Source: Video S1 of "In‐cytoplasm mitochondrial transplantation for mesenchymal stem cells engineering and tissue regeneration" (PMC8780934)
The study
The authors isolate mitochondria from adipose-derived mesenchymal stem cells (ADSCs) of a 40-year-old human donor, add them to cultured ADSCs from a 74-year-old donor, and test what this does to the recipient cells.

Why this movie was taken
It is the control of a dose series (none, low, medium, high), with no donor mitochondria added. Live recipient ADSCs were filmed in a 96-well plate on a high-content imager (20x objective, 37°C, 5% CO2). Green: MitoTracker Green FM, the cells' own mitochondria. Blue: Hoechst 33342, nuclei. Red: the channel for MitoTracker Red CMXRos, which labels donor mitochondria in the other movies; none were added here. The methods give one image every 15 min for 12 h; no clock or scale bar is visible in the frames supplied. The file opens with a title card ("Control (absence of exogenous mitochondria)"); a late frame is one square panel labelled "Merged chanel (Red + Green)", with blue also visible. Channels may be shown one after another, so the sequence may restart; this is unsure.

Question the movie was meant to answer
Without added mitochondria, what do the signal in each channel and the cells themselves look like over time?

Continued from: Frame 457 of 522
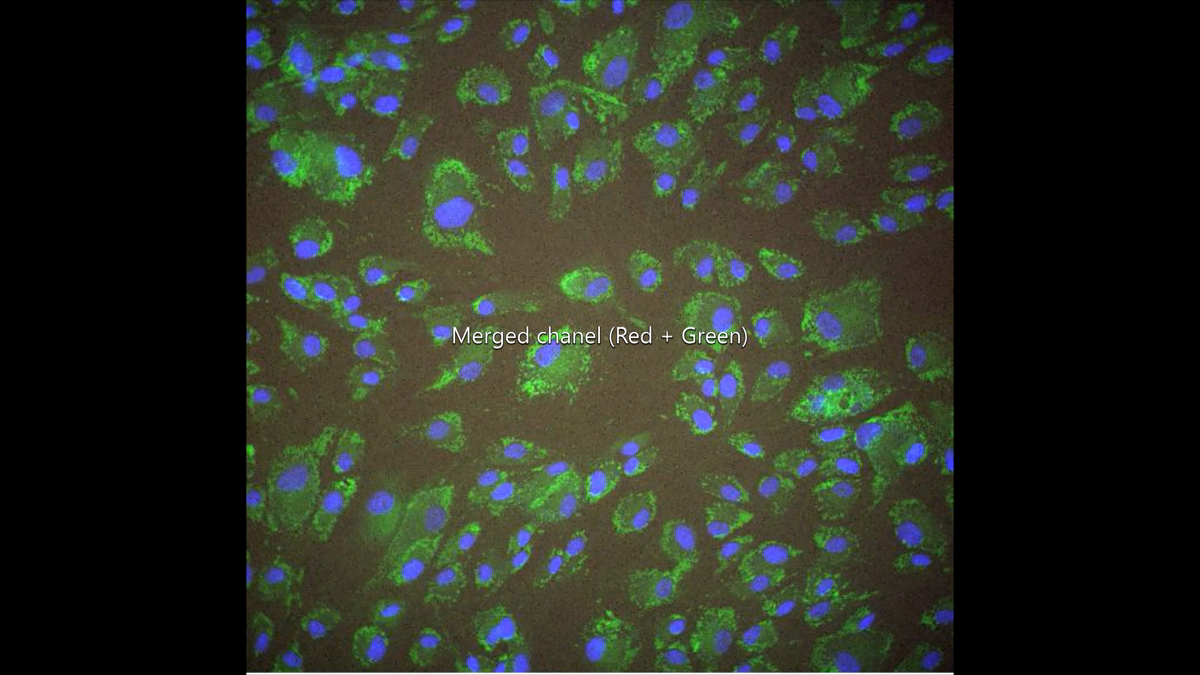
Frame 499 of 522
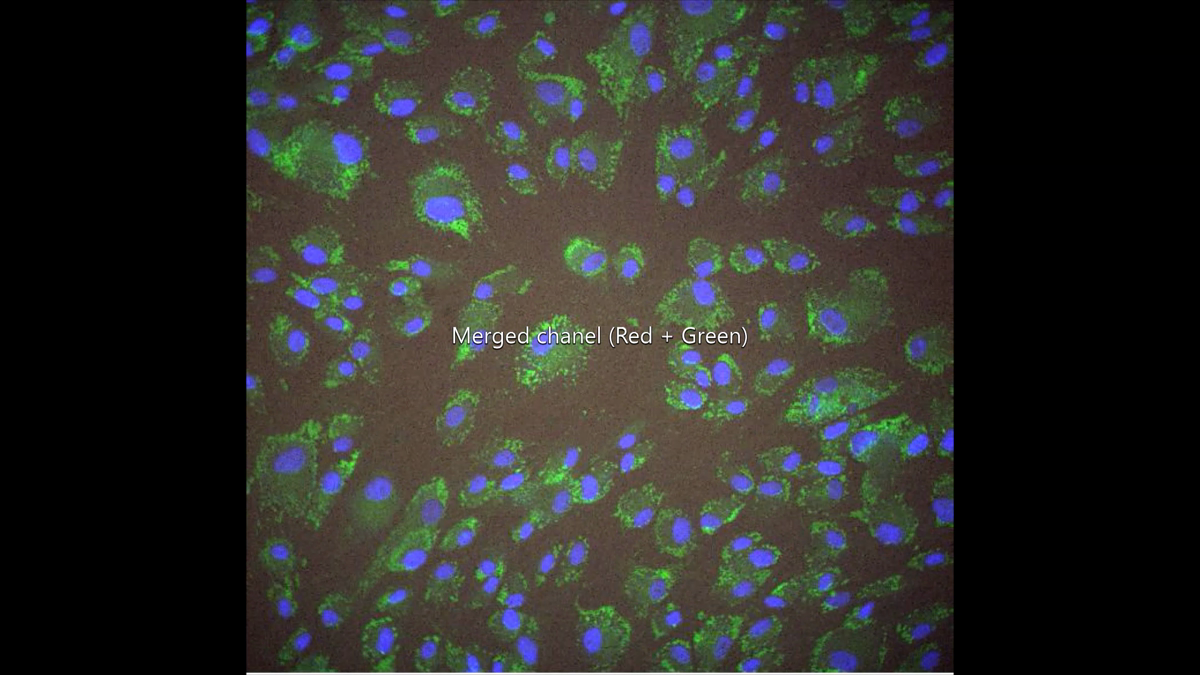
The aged ADSCs keep crawling in replay, and the merge supports the earlier reading that nucleus and mitochondria can move out of step. Below the largest-nucleus cell, a small cell's nucleus holds beside its dense MitoTracker Green cluster, then advances into the faint process ahead, leaving granules behind. Cytoskeletal forces on the nucleus probably act before the organelles catch up.

The largest-nucleus cell first keeps its pointed corner, then shortens it into a compact, granule-packed wedge, consistent with retraction. In the large bright patch beside it, two nuclei flanking one mass of staining gradually draw apart, so these are probably overlapping cells rather than one binucleate cell. Two other nuclei come side by side by migration, not division.

The hazy group keeps both its Hoechst-stained body and the separate, stain-free hole, though the hole loses contrast; their persistence side by side supports a small nucleus next to a vacuole. Green haze between cells still falls, whereas the donor-channel haze creeps upward and forms no mitochondrial pattern.

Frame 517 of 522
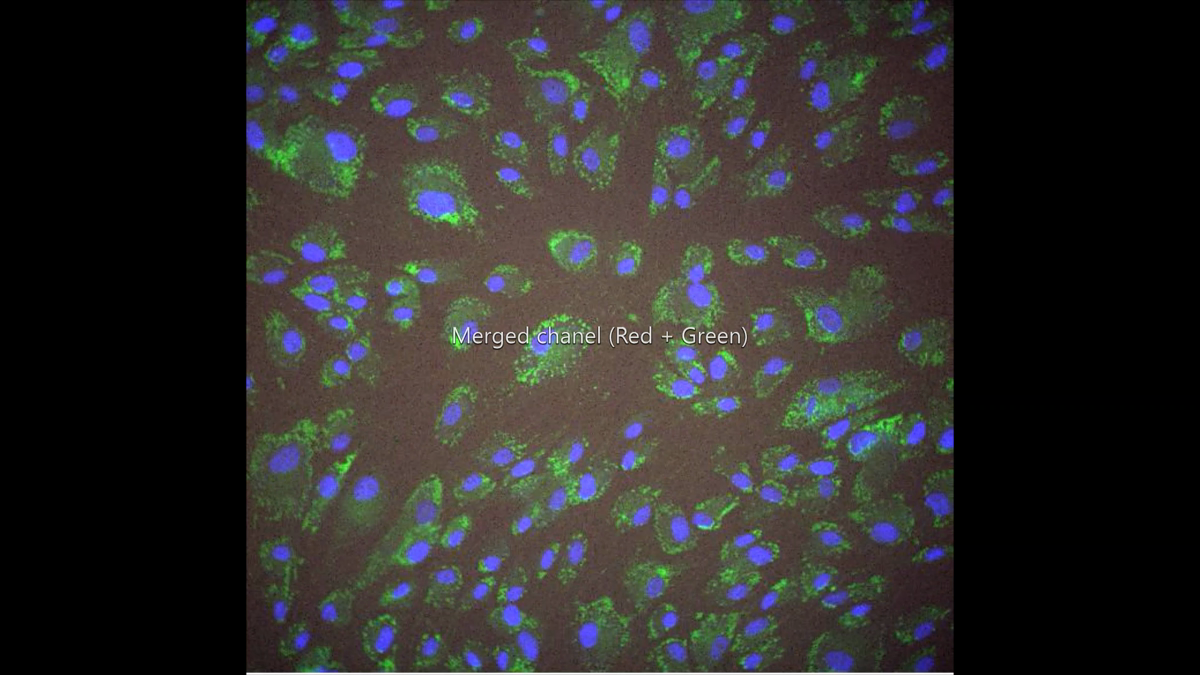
The aged ADSCs end the replay by retracting, and in the pair beside the central cell both cells do so almost together. They stay in contact through the first half, one with a long granule-lined process, the other with a tapered tail. Then both structures shorten abruptly and the cells part, each compact, with its own nucleus and MitoTracker Green granules. Release of shared tension, followed by actomyosin recoil, would probably explain the timing; independent rear release remains possible.

The largest-nucleus cell absorbs most of its wedge, with granules still gathered around the nucleus. Several paired nuclei separate, while a small nucleus comes against a larger one near the central cluster, again by migration.

Green haze fades slightly further and the donor channel gains no mitochondrial pattern. Without added organelles, then, these cells keep moving, though nuclei travel at about half their starting pace, and retain stained mitochondria, with net retraction, no convincing division and no widespread death. Retained staining does not show how well the mitochondria respire.

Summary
These aged ADSCs form a non-confluent layer in which each cell extends, pulls its nucleus forward and retracts its rear. Motors on microtubules and the shifting cytoplasm probably redistribute its mitochondria. The same series plays three times: donor channel (visible by frame 91, to about 229), MitoTracker Green (about 235 to 373) and merge (about 379 to 517). Each pass holds 24 distinct images; if it spans the stated 12 h, one image stands for about 30 min and one hour is roughly 12 frames.

Nuclei migrate individually throughout, meeting, overlapping and separating, but they slow: the median step falls from about 0.18 to 0.09 nuclear lengths per image. Diffuse MitoTracker Green falls steadily, reaching half its total loss at about 3 h (frame 271), while granules keep their contrast. From about 4 h (frame 289), retraction becomes prominent: the cell with the largest nucleus pulls its long extension into a lobe, then ends as a compact oval (frame 373). One small upper cell rounds up and re-enlarges its nucleus (frames 241 to 289). Near 9 to 10 h (frames 349 and 499), one small cell's nucleus advances ahead of its mitochondria. I saw no convincing division and no widespread death.

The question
The movie answers this largely. Without added mitochondria, the donor channel holds a diffuse background with isolated specks (frames 91 to 229). Outside nuclei its fine pattern is essentially uncorrelated with MitoTracker Green (at most about 0.05), whereas in the low, moderate and high dose movies the correlation reaches about 0.5, 0.8 and 0.8. Its background is not constant: it brightens by about a third, and the Hoechst haze roughly doubles. The dosed movies show a much darker donor background, so the control is probably displayed on a stretched scale, and raw brightness should not be compared between movies.

MitoTracker Green dims by about 70% in whole-field mean (frames 235 to 373), mostly through loss of haze, probably bleaching or depletion of free dye; the granules persist. Nuclei remain intact and roughly constant in number, near 145 counted per image. The area with granular staining shrinks by about a seventh, which fits modest net retraction.

These are display values, not raw intensities, and one field shows no replicate variation. A one-hour mitosis would appear in only about two images. The staining does not report respiration, and the control cannot test leakage of CMXRos.

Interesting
Nuclei slow about twofold over 12 h, and most tracked nuclei (about 84%) take part. The low, moderate and high dose movies slow to the same extent, so the cause is probably shared: light or dye stress, or settling after the medium and dyes were added. I am fairly sure of the slowing and unsure of its cause. In other cells, low Hoechst doses already reduce proliferation (PMC11468280), so the lack of division here may not be purely age. Wells imaged only at the start and end, with and without Hoechst, would test it.

Many cells retract without added mitochondria. I am moderately sure, because fading dye can hide thin margins. A membrane or actin marker would test it.

Nuclei sometimes move before mitochondria (frames 349 and 499). The forces moving the nucleus may act partly independently of those carrying organelles. I am fairly sure of the event in one small cell, but not how common it is. Imaging every minute, with inhibitors of myosin II or dynein, would separate the forces.

Large nuclei, which may mark senescent or polyploid cells, do not sit stiller than the rest: nuclear area shows no clear relation to distance travelled (rank correlation about 0.1), and the largest nucleus moves about as far as its neighbours. If these cells are senescent, that has not obviously stopped them moving. Staining for senescence-associated β-galactosidase and p21 after tracking would test it.

